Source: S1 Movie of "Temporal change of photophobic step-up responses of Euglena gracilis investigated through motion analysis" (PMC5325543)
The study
The authors confine a small group of Euglena gracilis (Z strain, a motile microalga) in a closed, round micro-chamber (2.49 mm wide, 140 µm deep), expose the cells repeatedly to strong blue light over several hours, and analyse their swimming.

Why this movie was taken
It shows the first whole-area illumination run (experiment 1A) on about 16 cells grown in Cramer-Myers medium under weak light. Blue light (430-520 nm, about 20 mW/cm2) comes from below, 32 s on and 32 s off; constant red light is used for viewing. These are processed trace images, not raw video: frames were differentiated, thresholded and superimposed, so each short line is the path of a moving cell. Trace images refresh at 0.77 per second (about 1.3 s apart). The printed clock (min:s) runs from 03:14 to 05:48; the other number appears to be a frame count. The grey circle is probably the chamber edge. The meaning of the red and white trace colours and of the blue background is not stated for this movie. No scale bar.

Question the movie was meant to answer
Does the cells' swimming differ between periods with and without blue light, and if so, how and how quickly?

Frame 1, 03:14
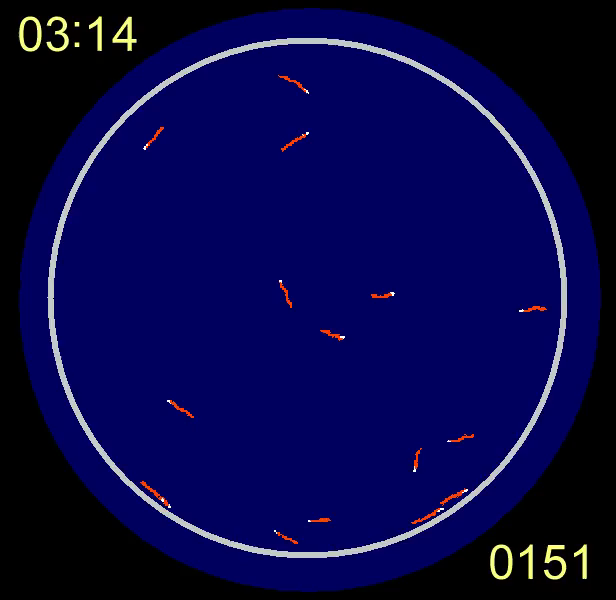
Each trace is the recent path of a single *Euglena gracilis* cell, which pulls itself forward with one emergent anterior flagellum while rolling about its long axis. From other work, blue light is sensed beside the flagellar base by a flavin-binding photoactivated adenylyl cyclase. A sudden rise in blue light raises cAMP and changes the flagellar beat, so the cell turns or tumbles. The viewing red light barely excites this flavin sensor, so it should reveal swimming without triggering that response. Because blue light comes from below over the whole area, cells have no lit-dark border to avoid within the plane. The experiment asks whether each cell changes its path when the light switches, how fast, and whether it recovers.

Here the population is cruising. About 15 traces, matching the roughly 16 cells, are short, nearly straight and similar in length, with headings in many directions, so the cells share no obvious direction. If the circle is the chamber edge and a trace spans one refresh, they swim at roughly 100 µm/s, typical for *Euglena*. Several run along the wall, which probably guides them. Slight waviness could reflect rolling, though pixelation may contribute. Straight paths suggest blue light is off, or that cells have adapted to it; this frame cannot tell which.

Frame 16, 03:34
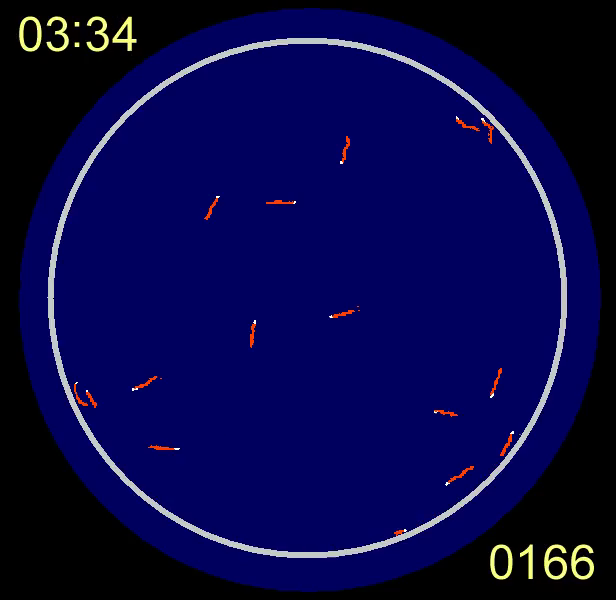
The cells keep cruising for 20 s and show no shared response. They all turn at their own moments, and mostly at the wall, which points to contact rather than a light switch. Successive positions give about 110 µm/s for one central cell, close to its trace length per refresh, so the earlier speed estimate holds if the circle is the chamber edge. The white tip is the leading end.

That cell swims nearly straight to the far wall, bends along it and heads back inside within about 5 s. Two others arriving at the opposite side also curve and leave. Another pair follows the rim for most of the interval before veering inward. Probably the wall pivots the cell body while the flagellum keeps beating, though mechanosensory steering is possible. One rim cell is slower, perhaps from wall drag.

The interval is shorter than one 32 s phase, so there may have been no switch. The light state remains unknown.

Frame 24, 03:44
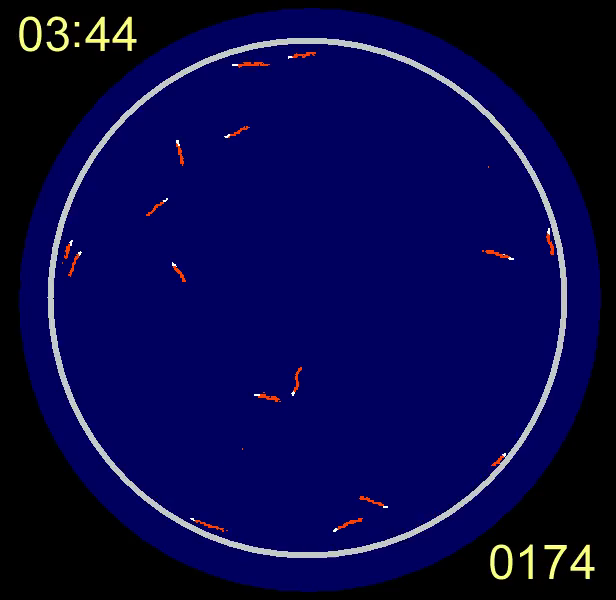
The cells are still cruising, and no shared turn or slowdown appears. A cell crossing the chamber averages about 110 µm/s, matching the earlier estimate. The unbroken run now spans 30 s, nearly one full 32 s phase, so a light switch should be due within seconds if it has not already passed without effect. Straight swimming still fits either darkness or adapted cells.

Not every turn needs the side wall. One cell in the upper interior slows, leaves a short hooked trace and reverses within about 3 s, while its neighbours carry on. This is probably a spontaneous change in flagellar beating, though contact with the floor or ceiling, only 140 µm apart, is possible.

The slow rim cell covers only about 55-60 µm/s, whereas another follows the wall at about 95 µm/s. It stays slow even after moving slightly inward, so weaker propulsion now seems likelier than my earlier suggestion of wall drag. A faster cell arrives beside it, bends along the wall and leaves the opposite way.

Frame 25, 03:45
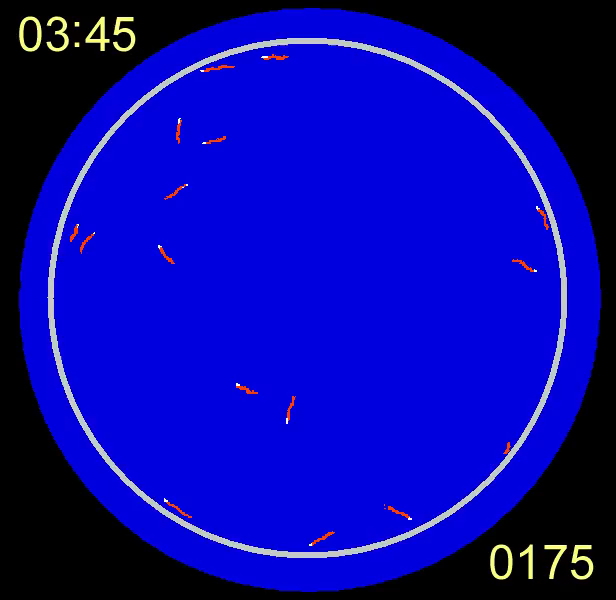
The blue light has very probably just come on. The whole field brightens uniformly at 03:45, about 31 s into the run, as a 32 s schedule would predict, so the background most likely marks the light state. If so, the earlier straight swimming was in darkness, and my alternative of light-adapted cells is now unlikely.

The cells have not visibly reacted yet. All 16 can be matched to their previous traces, and nearly all keep close to their earlier heading, covering mostly 75-120 µm/s. The few bends are at or near the side wall and look no different from before. The slow rim cell stays slow, at about 55 µm/s.

In other *Euglena* work, a blue step-up raises cAMP within about 0.2 s (PMC13024336), and a step-up in light switches the flagellum to its turning beat in about 0.2 s (PMC11588070). Each trace integrates about 1.3 s, so this one may be mostly swimming before the switch. The absence of turning therefore sets no firm delay; a response should show as curved or shortened traces in the next refreshes.

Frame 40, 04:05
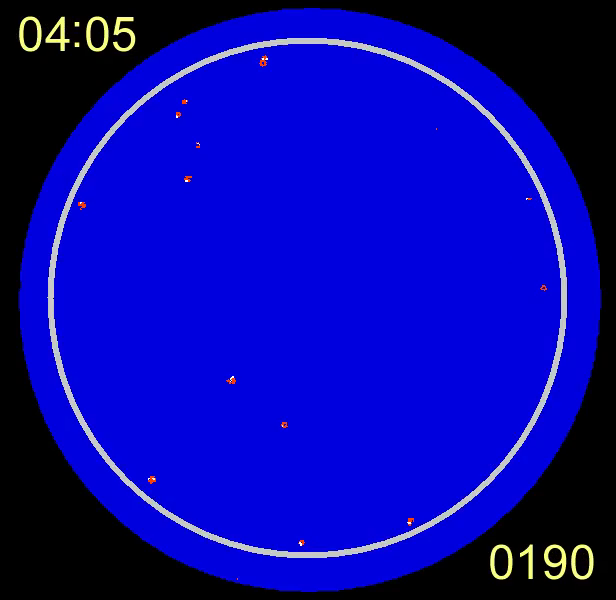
The cells have abandoned forward swimming and now turn almost on the spot. At 03:47, one refresh after the light-on cue, most traces are already stubs, lying mostly 25-55 µm past the leading ends at 03:45, less than half a refresh of cruising. By 03:48 all 16 are compact spots, at the wall and in the interior alike. Most then shift only a few µm/s, against about 100 before. This near-simultaneous stop away from walls strongly supports the brightened background as the marker of blue light.

Several spots are tiny rings, about 30 µm across, as expected if the body pivots about its own middle. The flagellum is therefore probably still beating, but sideways: in other work strong light locks *Euglena* into a turning beat and localized spinning (PMC11588070). With light from below everywhere, turning finds no darker side within the plane.

The arrest persists 20 s into illumination with no general recovery, though one upper cell drifts at about 20 µm/s near the end. Three cells drop out of view where they stopped; since differencing hides motionless cells, they may have become still, and cell loss need not be involved.

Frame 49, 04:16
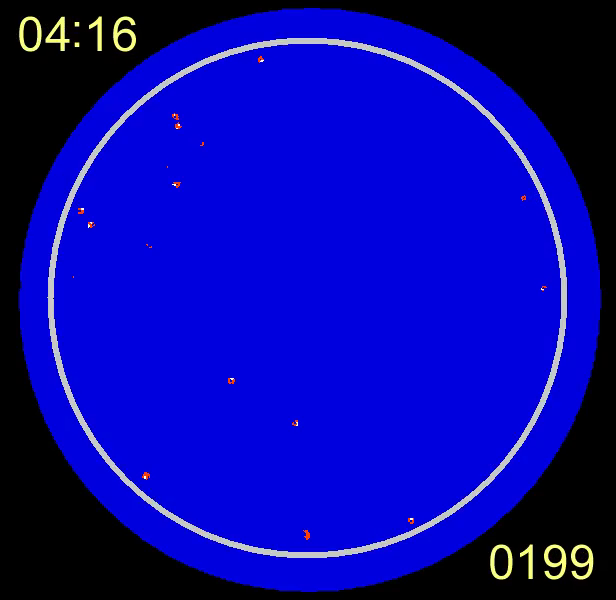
The cells stay locked in on-the-spot turning through almost the whole blue phase. About 31 s after light-on, all 13 clear traces from 04:05 are still compact spots or rings. The light sensor has probably kept cAMP high enough to hold the flagellum in its turning beat, with little adaptation, though photodamage is not yet excluded. A prompt return to swimming in darkness would argue against damage.

Three cells barely leave their spots, while others creep about 25-60 µm in 11 s, in different directions. That rules out a common flow and suggests slightly off-centre pivoting. In the upper pair, at least one cell drifts faster, near 20 µm/s, until about 04:11, then slows again, so it had not recovered.

A cell near the side wall becomes visible at 04:09 and stays, and a fainter one appears at 04:14. They are probably two of the three missing cells, moving again enough to register, which supports temporary stillness over cell loss.

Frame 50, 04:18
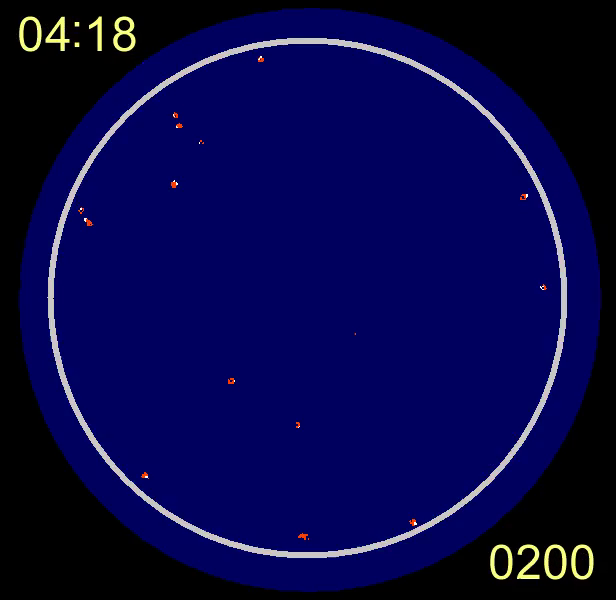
The blue light has very probably just gone off, but the cells have not yet resumed swimming. The background dims about 33 s after it brightened, matching the 32 s phase and strengthening its reading as the light marker. All 14 clear traces remain as compact spots or rings in nearly the same places. The largest shifts are about 15-25 µm, whereas a cruising cell would cover roughly 125 µm in one refresh.

This trace may still record mostly motion under light, so it sets no recovery delay. In other work, *Euglena* cAMP falls to dark levels within about a second of light-off (PMC13024336), whereas the turning beat relaxes back to forward swimming over about 25 s (PMC11588070). Any long delay would therefore more likely lie downstream of cAMP. *Euglena* also has a separate step-down response, which persists weakly when the cyclase is silenced (PMC13024336) and could prolong turning. The next refreshes should test reversibility against photodamage.

The faint trace that appeared at 04:14 has vanished again, so it is weak evidence for a missing cell restarting; the one visible since 04:09 persists.

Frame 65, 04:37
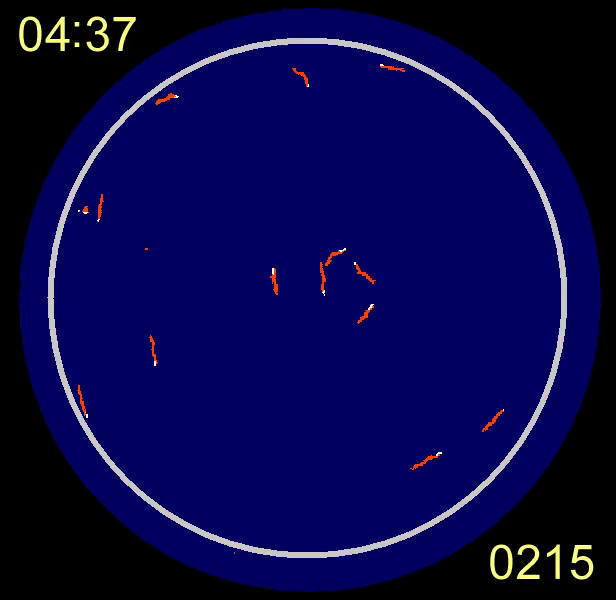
The cells have recovered forward swimming in darkness, so the blue-light arrest is largely reversible, which argues against lasting photodamage. By 04:37, 13 cells draw elongated traces and cover mostly 70-110 µm/s, close to their cruising speed before light, and they share no heading.

Recovery is slower and more staggered than the stop. Two cells near the side wall leave their spots by 04:22, about 4 s after the light-off cue. Many others follow by 04:24-04:27, several with short, hooked traces, while two interior cells still show only stubby traces at 04:27 and reach cruising speed by about 04:34. The flagellar beat therefore probably returns gradually, with tight pivoting opening into wider curves and then forward swimming. Because cAMP itself falls within about a second of darkness in other work, the cell-to-cell spread more likely reflects slow relaxation downstream, in the steps that hold the flagellum in its turning beat; a step-down response could also contribute.

One cell beside the wall remains compact, creeping at about 20 µm/s. A faint, nearly fixed dot lies within about 25 µm of where an interior swimmer stopped under blue light and faded from view at about 03:54, so it is probably that same cell, still almost motionless. Neither shows why recovery is incomplete.

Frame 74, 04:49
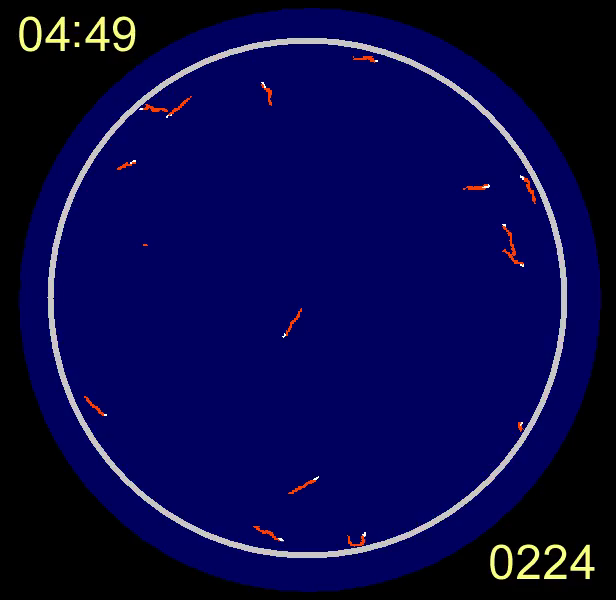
The population is back to dark cruising, and a wall cell lagging at 04:37 has now restarted, about 25 s after the light-off cue. It stays compact until about 04:42, draws a short trace at 04:45, then moves inward at roughly 60 µm/s. Its return further weakens the case for lasting photodamage. A lag this long fits the roughly 25 s relaxation of the turning beat reported elsewhere (PMC11588070), though a late step-down response is possible, and its slower speed may be its own baseline.

By 04:49, 14 cells draw travelling traces, and one crossing the interior averages about 105 µm/s, close to its pre-light pace. Turns are again individual and often at the wall: one cell swims into it and draws a U-shaped trace about 80 µm wide, reversing within one refresh.

A compact trace beside the opposite wall, present from 04:42, lies within about 20 µm of where a cell faded from view at about 04:00, so it is probably that cell becoming active again. The faint interior dot persists, shifting only about 20 µm; it is probably the interior swimmer that stopped at 03:48 and has still not recovered after 31 s of darkness. Together these account for about 16 cells. The next light-on is due within seconds.

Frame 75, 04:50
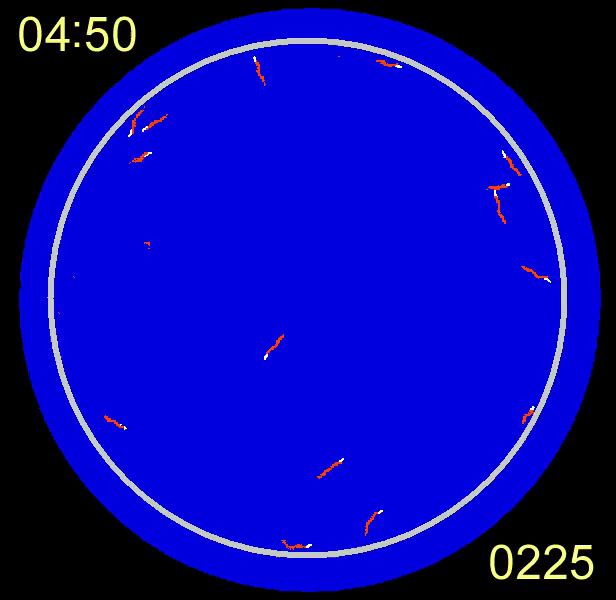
The second blue phase has very probably begun, but the cells are still swimming forward. The background brightens at 04:50, 32 s after the light-off cue and 65 s after the first light-on, as a 64 s cycle predicts. All 15 other cells draw travelling traces worth about 65-120 µm/s, and most hold their headings. The few bends occur at the wall, such as two cells turning to run along it. The cell that made the U-turn is now heading inward.

As at 03:45, this trace may contain mostly pre-switch swimming, so it sets no delay.

The compact cell beside the wall has also moved off, drawing roughly 95 µm in this refresh. It had therefore restarted only near the end of darkness, so 32 s appears just long enough for nearly the whole population to recover. The faint interior dot barely moves. With almost every cell swimming again, the next refreshes can test whether the arrest repeats or whether sensor or flagellar response has weakened after one exposure.

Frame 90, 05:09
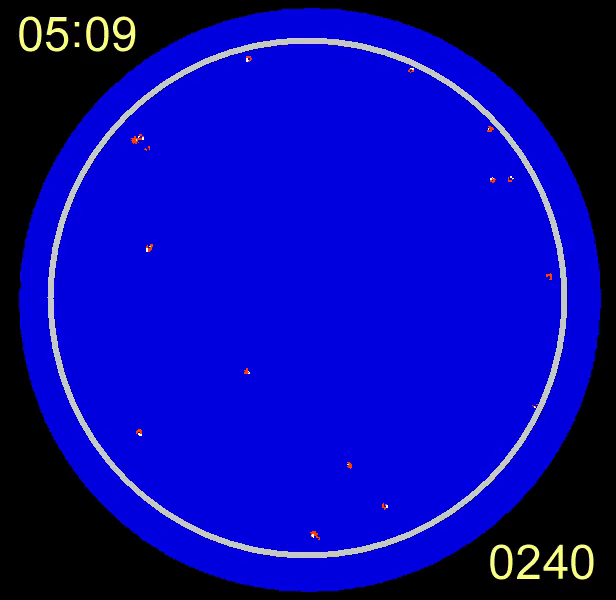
The second blue phase reproduces the arrest in full, so one 32 s exposure has not visibly weakened sensor or flagellum. Traces are mostly stubs by 04:51, and by 04:53 all 15 swimmers, at the wall and in the interior, have shrunk from lines to compact spots.

The delay can now be bounded. From the leading ends of their 04:50 traces, most cells advanced only about 15-50 µm, or 0.2-0.5 s of cruising, against roughly 250 µm if they had kept swimming. If the light came on within that refresh, forward swimming failed within about 2 s. That speed fits a photoactivated cyclase raising cAMP directly, though cAMP is not measured here.

The arrest holds through 05:09, 19 s into illumination. Two cells followed across the interval creep only 3-5 µm/s, again consistent with slightly off-centre pivoting and little adaptation.

The faint interior dot, almost motionless in darkness, becomes a clear spot at 04:53, fades, and strengthens again by 05:09. It lies where a swimmer stopped in the first light phase, so it is very probably that cell, still able to respond to light although it had not resumed swimming. One cell at the side wall registers only intermittently, probably because it is almost still.

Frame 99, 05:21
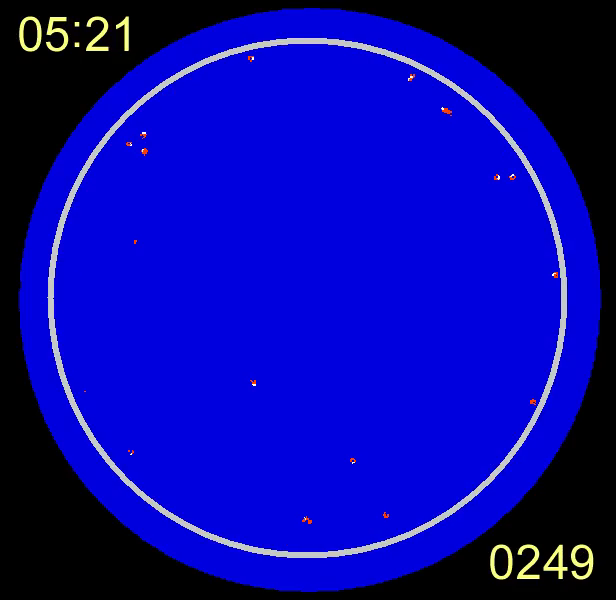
The cells stay in on-the-spot turning almost to the end of the second blue phase. At 31 s after light-on the background is still bright, and all 16 cells appear as compact spots or tiny rings, so a repeat exposure holds them about as well as the first. Most creep only 1-9 µm/s in different directions, still as expected from off-centre pivoting rather than flow, and the clustered trio near the wall simply spreads apart.

One cell escapes partly. It leaves the side wall and covers about 230 µm, averaging 19 µm/s, in uneven bouts that reach roughly 40 µm/s in the last 2-3 s. Because the light is still on, this could be partial adaptation or a briefly more forward-directed beat, but it remains well below cruising speed.

The intermittently visible wall cell gives a fuller trace at 05:21, so it is moving more but not travelling. Having all 16 in view, against 13-14 in the first phase, argues against cell loss. Light-off is due within seconds.

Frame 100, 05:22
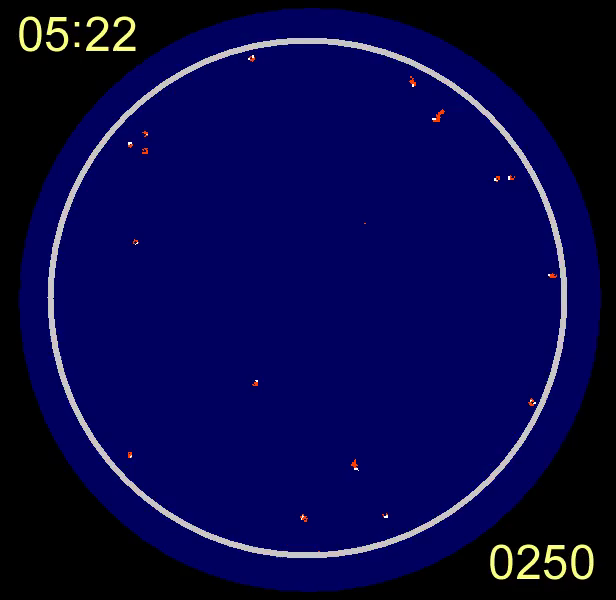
The second blue phase has very probably just ended, but the population has not yet resumed swimming. The background dims at 05:22, 32 s after the second light-on cue, and all 16 cells are still compact or stubby traces close to their previous spots. Most shift about 15 µm or less, whereas a cruising cell would cover roughly 125 µm in one refresh. As at 04:18, this trace may be mostly motion under light, so the lag is not yet measurable; the flagellum is probably still in its turning beat.

Three cells go a little further. One near the side wall draws a bent trace while advancing at about 40 µm/s, probably the partial escaper already moving under light, so light-off need not explain it. Its neighbour and one interior cell draw stubby traces some 45 µm long, which could be off-centre pivoting or the first loosening of the turn. The next refreshes should show whether recovery is again slow and staggered.

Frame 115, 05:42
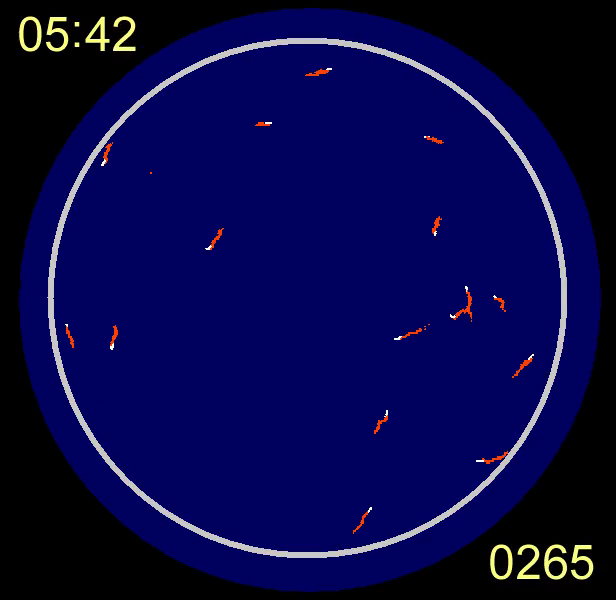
The cells recover forward swimming in darkness for a second time, so two exposures have left the sensor and flagellum able to reset. Recovery is again staggered. One cell near the side wall draws a travelling trace by 05:26, about 4 s after light-off; several others follow by 05:29-05:31, and a few are still stubby or hooked at 05:35. The interior cell that stayed almost motionless through the whole first dark phase starts to swim at about 05:35-05:36. By 05:39 all 16 travel, and at 05:42 they cover roughly 60-110 µm/s with no shared heading. The slowest cells thus finish sooner than after the first phase, though two cycles cannot establish a trend.

At 05:25, about 3 s after light-off, nearly the whole population fades together to dots or drops out, and several cells stay faint until 05:29 before swimming off from where they were. A milder fade came at 04:20. Probably the turning beat weakens almost in step before forward beating resumes cell by cell. A brief step-down response is also possible, and thresholding may exaggerate the fade. The partial escaper appears compact at 05:26 before swimming, so its movement under light was probably not full adaptation.

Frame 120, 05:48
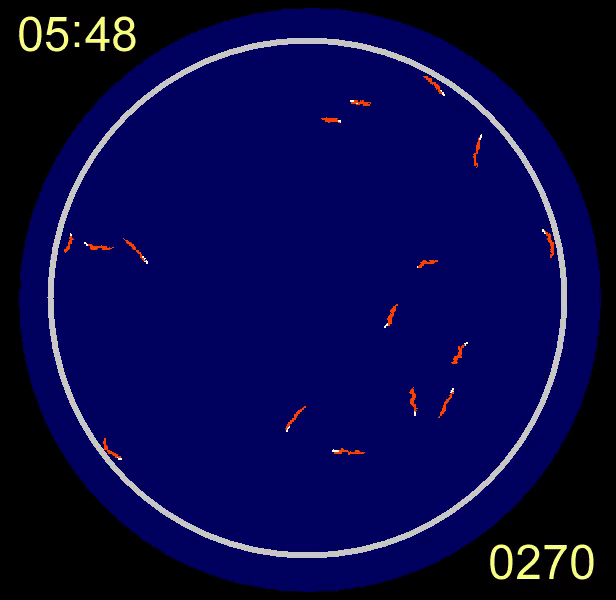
The population has settled back into dark cruising after its second arrest. By 05:48, 26 s after light-off, all 16 cells travel, averaging about 50-110 µm/s over the interval with no common heading. The slowest cell stays near 50 µm/s while its neighbours pass it. Slow swimmers were present before any light, so this need not be incomplete recovery.

Turns are individual again and occur mainly at the wall: one cell on each side meets the rim and bends along it, while another leaves the rim and pivots inward over about 2-3 s. Cells whose paths cross continue without obvious deflection, so they probably swim independently.

The next light-on is due near 05:54, after the movie ends. Across two cycles, strong blue light replaces forward swimming with on-the-spot turning within about 2 s; darkness reverses it over roughly 4-32 s, cell by cell, except for one cell that resumed only in the second dark phase. Fast switching into a turning beat and slow relaxation out of it, known from other work (about 0.2 s and 25 s, PMC11588070), would explain this asymmetry. Slow cAMP clearance is less likely, since cAMP falls within about a second of darkness (PMC13024336); neither beat nor cAMP was measured here.

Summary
Each *Euglena* pulls itself forward with one flagellum. In other work, blue light activates a flavin-bound cyclase beside the flagellar base, and the resulting cAMP alters the beat; neither was measured here. From 03:14 to 03:45 the cells cruise at mostly 70-120 µm/s (if the circle is the chamber edge), turning individually and often at the wall. The background brightens at 03:45, very probably marking light-on. Traces are stubs by 03:47, and by 03:48 all cells have swapped forward swimming for nearly on-the-spot turning, some drawing rings about 30 µm across; most hold it throughout the light phase. After the background dims at 04:18, cells resume swimming one by one from 04:22 to about 04:45-04:50, except one interior cell that stays almost motionless. The second light phase, from 04:50, repeats the arrest by 04:53. After light-off at 05:22, recovery runs from 05:26 to 05:39 and includes that last cell. At 05:48 all 16 cells travel without a shared heading, so neither exposure caused visible lasting damage to motility.

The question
Yes, swimming differs clearly: cells travel in darkness (03:14, 04:37, 05:48) and turn almost in place under blue light (04:05, 05:21). The arrest is nearly simultaneous, at the wall and in the interior. It is largely in place one refresh after each light-on cue (03:47, 04:51) and complete by the next (03:48, 04:53); path lengths suggest forward swimming fails within 2 s. Recovery is slower and staggered, roughly 4-32 s after light-off, and one cell missed the first dark phase altogether. The movie answers whether and how swimming differs clearly, but how quickly only partly: each trace integrates 1.3 s, and the light state is inferred from the background and the 32 s schedule. It cannot show flagellar beat or mechanism.

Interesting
1. Cells stop together but restart individually. The asymmetry is firm, the cause a guess. Elsewhere the turning beat switches on in about 0.2 s but relaxes over about 25 s (PMC11588070), while cAMP falls to dark levels within about a second (PMC13024336), so the slow step is probably downstream of cAMP; a step-down response could add to it. Tracking identified cells over many cycles would show whether each has its own lag; a cAMP reporter with flagellar imaging, and cyclase silencing, could separate the causes.

2. Turning lasts nearly the whole 32 s with little adaptation, yet one cell crept about 230 µm before 05:21, then was compact at 05:26. Its cyclase signal may have been weaker, or its beat briefly more forward-directed. I am confident of the movement, not of its cause. Longer exposures and graded intensities, with high-speed flagellar imaging, could tell.

3. At 05:25, about 3 s after light-off, nearly every cell faded to a dot or vanished at once, with a milder fade at 04:20, before cells swam off one by one. The turning beat may weaken before forward beating resumes, or this may be a brief step-down response. I am confident of the fade, less of its meaning, because differencing and thresholding hide slow cells. Raw high-speed video across light-off would test it.

